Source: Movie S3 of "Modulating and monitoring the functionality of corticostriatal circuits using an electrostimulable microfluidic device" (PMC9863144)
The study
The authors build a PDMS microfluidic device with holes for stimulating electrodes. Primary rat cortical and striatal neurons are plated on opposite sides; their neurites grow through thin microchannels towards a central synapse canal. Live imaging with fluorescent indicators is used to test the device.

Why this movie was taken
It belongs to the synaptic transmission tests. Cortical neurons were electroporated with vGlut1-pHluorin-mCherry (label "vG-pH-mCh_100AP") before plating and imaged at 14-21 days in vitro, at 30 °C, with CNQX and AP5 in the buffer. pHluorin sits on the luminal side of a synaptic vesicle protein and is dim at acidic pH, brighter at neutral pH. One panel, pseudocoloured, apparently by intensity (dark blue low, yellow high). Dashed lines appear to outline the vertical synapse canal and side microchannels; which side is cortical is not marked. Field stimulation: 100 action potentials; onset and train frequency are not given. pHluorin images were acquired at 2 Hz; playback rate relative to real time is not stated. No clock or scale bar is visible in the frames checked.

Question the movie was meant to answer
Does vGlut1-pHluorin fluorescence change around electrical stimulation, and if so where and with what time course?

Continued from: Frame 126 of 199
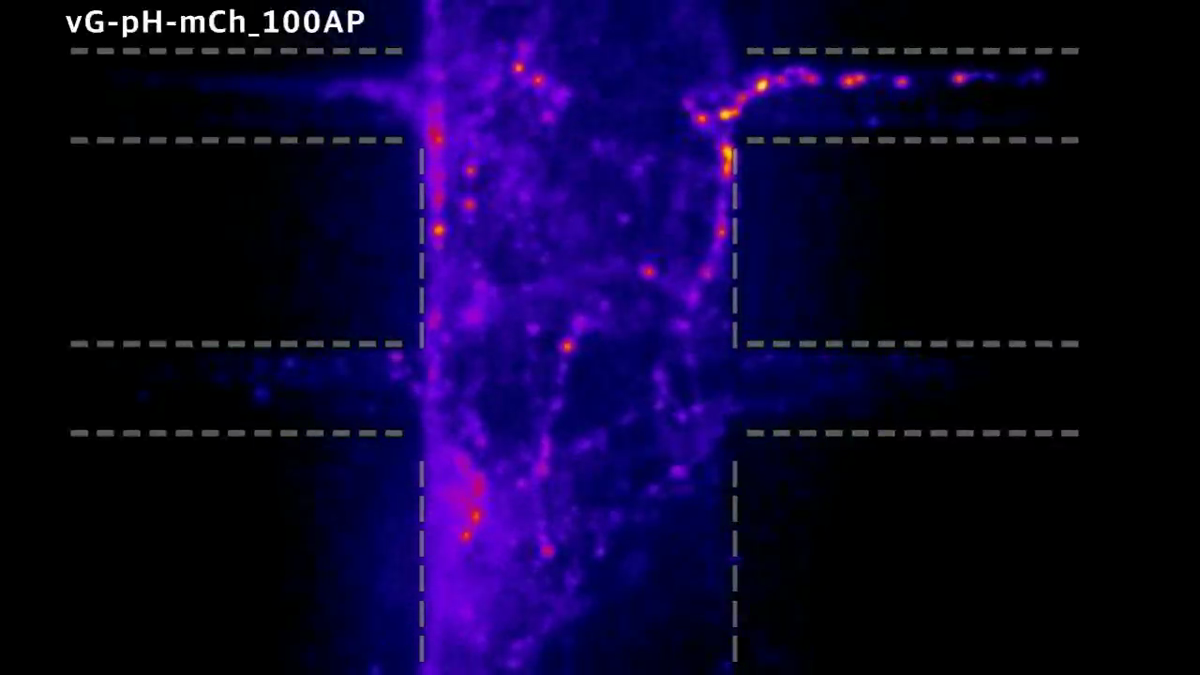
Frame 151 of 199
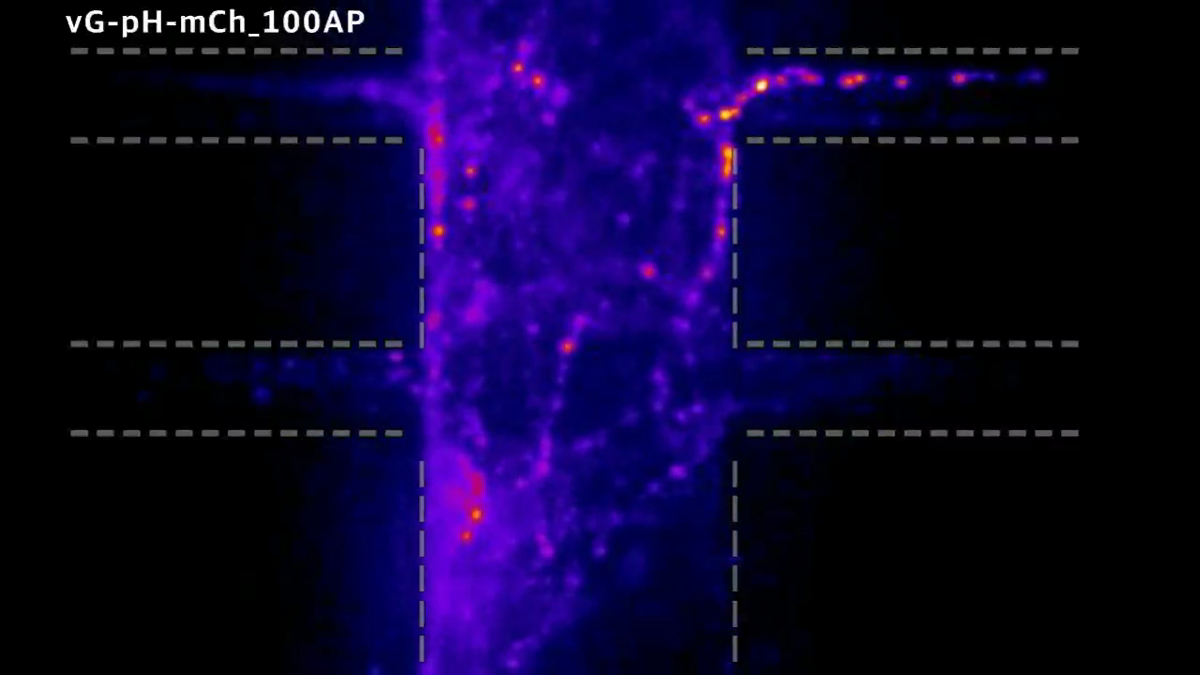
The terminals stay in their post-train resting state, with fusion and retrieval now roughly balanced and no visible sign of renewed release. The boutons near the lower microchannel mouth hold nearly level vGlut1-pHluorin and keep their places. At 2 Hz, this extends the quiet period to about 56 s after the peak.

From about frame 131 several bright beads of the upper axon and the isolated bouton beside it dim together while immediate neighbours brighten, and most then drift part of the way back. Such paired, synchronous changes fit a tiny sideways shift of the sample, also hinted at in the baseline, better than release or retrieval. A bead near the lower end of the beaded neurite descending through the lower canal loses about a fifth of its signal from the same moment, but does not recover by frame 151. Slow endocytosis, bleaching or loss of part of its vesicle cluster could add to the shift; nothing visibly leaves along the neurite. Because this decline comes so late, after the bead had already returned to rest, it is weak evidence for recycling of vesicles fused during the train.

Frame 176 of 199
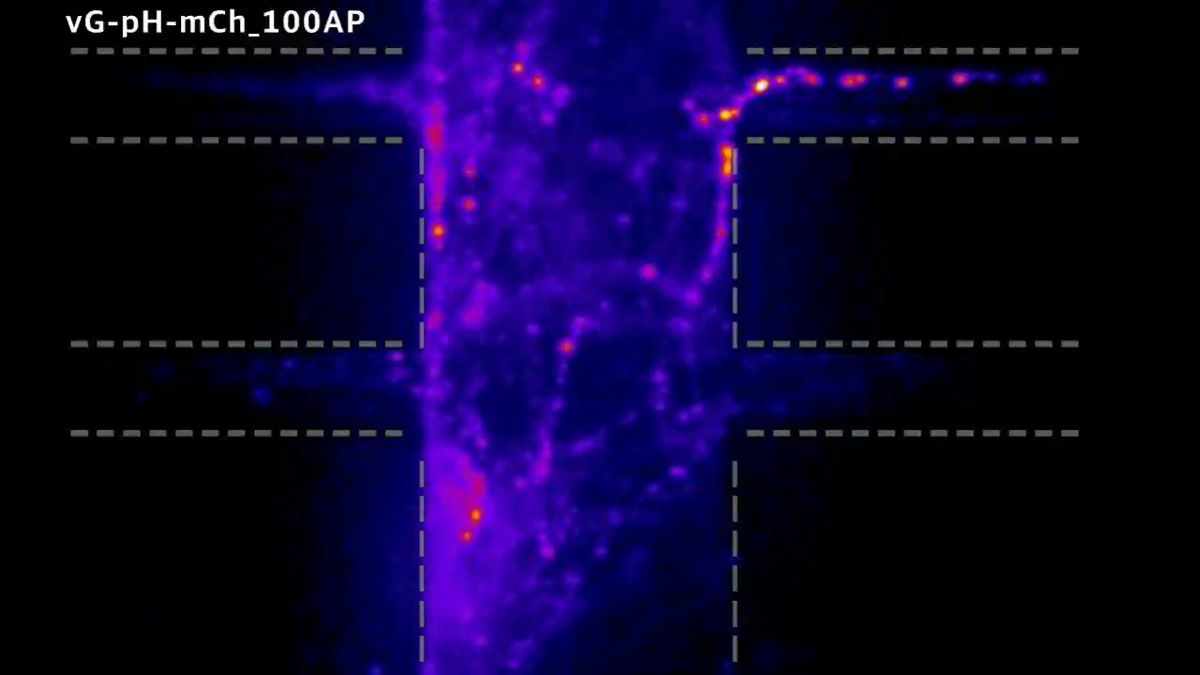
The terminals remain in their post-train resting state, with no sign of renewed release about 68 s after the peak if frames match 2 Hz acquisitions. Boutons near the lower microchannel mouth and the deeper bouton keep their places and nearly their vGlut1-pHluorin brightness, so fusion and retrieval are probably balanced or both low.

The isolated bouton close to where the beaded axon leaves the wall, and some beads of the upper axon, recover by about frame 165 and then dim again towards frame 176, while adjacent beads brighten. This repeats the paired change seen before, so a small shift of the sample explains it better than late endocytosis or bleaching, neither of which would reverse. The paired puncta near the opposite wall show no clear change. Any bleaching is too slow to separate here from such shifts. The mCherry channel, not shown here, could help separate lost focus or moving vesicles from a pH change.

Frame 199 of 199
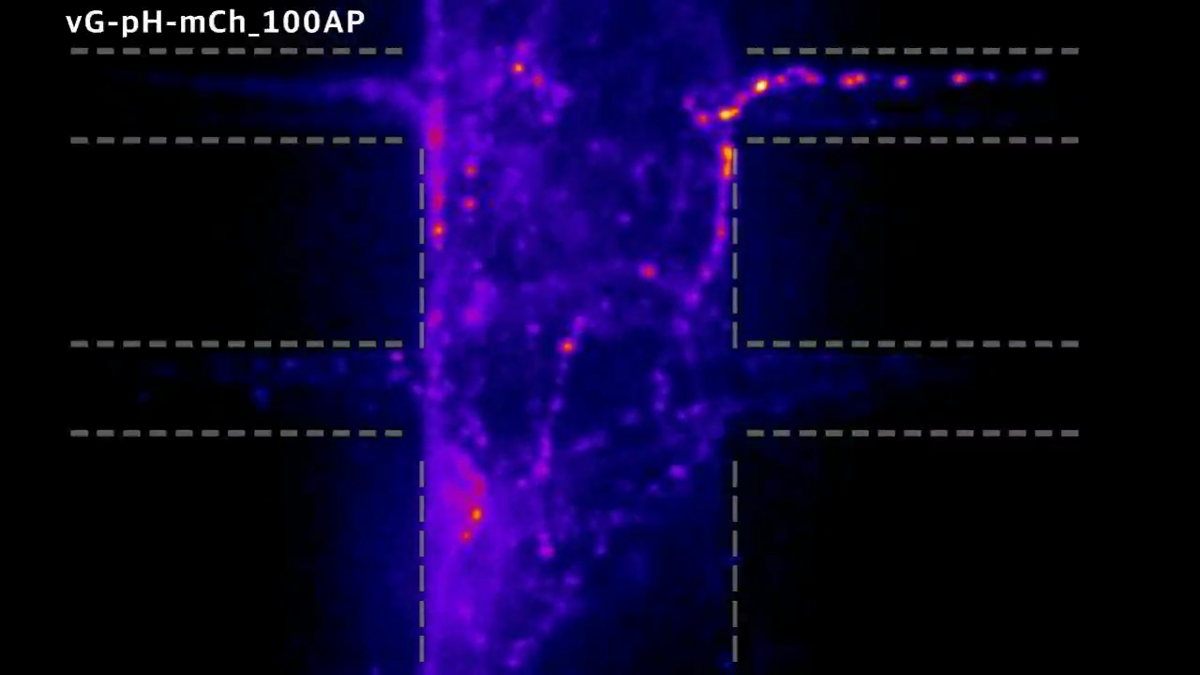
The terminals end the movie in the same resting state, about 80 s after the peak if frames match 2 Hz acquisitions. Boutons near the lower microchannel mouth keep their low vGlut1-pHluorin signal, and the upper axon's beads stay bright and in place. The deeper bouton and the isolated canal bouton look slightly brighter, but the isolated bouton is only undoing its last dip, so the small sample shift explains this as well as renewed fusion.

Across the movie, roughly 75 of about 120 detectable puncta brightened together over about 10 s from the appearance of the stimulus marker, then dimmed in place with a time constant of about 12 s. Most of them end at their starting brightness. This fits evoked exocytosis followed by local endocytosis and reacidification. Bright, persistently glowing boutons and faint ones gained similar amounts, so resting brightness alone does not identify releasing terminals. Release onto striatal partners remains untested here, since no postsynaptic signal is shown and CNQX and AP5 block their main glutamate receptors.

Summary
Cortical axons in the canal carry boutons whose vesicles hold vGlut1-pHluorin, quenched by the acidic lumen. Action potentials admit calcium and vesicles fuse, exposing pHluorin to neutral pH; retrieval and reacidification quench it again. Times below assume one frame per 2 Hz acquisition.

The boutons stayed nearly steady for 20 frames (10 s). From frame 21, when the presumed stimulus marker appeared, roughly 75 of about 120 detectable puncta brightened in place, most strongly near the lower microchannel mouth, in the lower canal and at a bright spot on the opposite wall. The climb was almost straight and peaked near frame 40, so release outpaced retrieval for about 10 s. The signal then decayed with a time constant of about 12 s, with 13% of the gain left at frame 91 (45 s) and 7% at frame 101, as expected for local endocytosis and reacidification. The terminals then stayed quiet to the end (99 s), apart from small paired changes that probably come from slight sample shifts.

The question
Yes: vGlut1-pHluorin fluorescence rises and falls around the marked stimulus. Frames 1–20 show the baseline, 21–40 the rise, 40–101 the decline and 101–199 the near-plateau. Faint boutons near the lower microchannel mouth show the largest changes, reaching three to four times their resting signal. Beads in the lower canal, where the axon leaves the wall and inside the lower microchannel respond too, and so do bright boutons of the upper axon, by a smaller fraction. Most responders end at their starting level. The decay is close to the 14 s reported for this reporter after 100 action potentials at 30 °C [PMC13188822]. Absolute sizes are uncertain because they are read back from a pseudocoloured, compressed movie. An unstimulated or tetrodotoxin control would establish that action potentials cause the response.

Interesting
1. Boutons that glow brightly at rest gain about as much signal as faint ones, so their fractional change is smaller. Bright sites may carry a large surface pool of transporter, or lie over out-of-focus haze, with ordinary release on top. The equal gain is fairly sure; the cause is not. An acid wash and ammonium chloride would measure the surface and total pools.

2. Boutons begin dimming at frame 40 while the marker still shows. The marker also lasts 31 frames in the companion movies of only 10 action potentials, so it probably does not show train length. The straight rise and sharp turn suggest the train itself lasted about 10 s, which means about 10 Hz. The timing is fairly sure, the frequency is inferred. Logged stimulus pulses would settle it, and bafilomycin, which blocks reacidification, would isolate exocytosis.

3. Some bright boutons end below their starting level, including the opposite-wall spot and a bead low on the descending neurite, each by about a quarter, although most responders return to baseline. Bleaching of surface pHluorin, net retrieval of stranded transporter or a small shift of the sample could explain this. Confidence in the cause is low. The mCherry signal and unstimulated controls would test it.

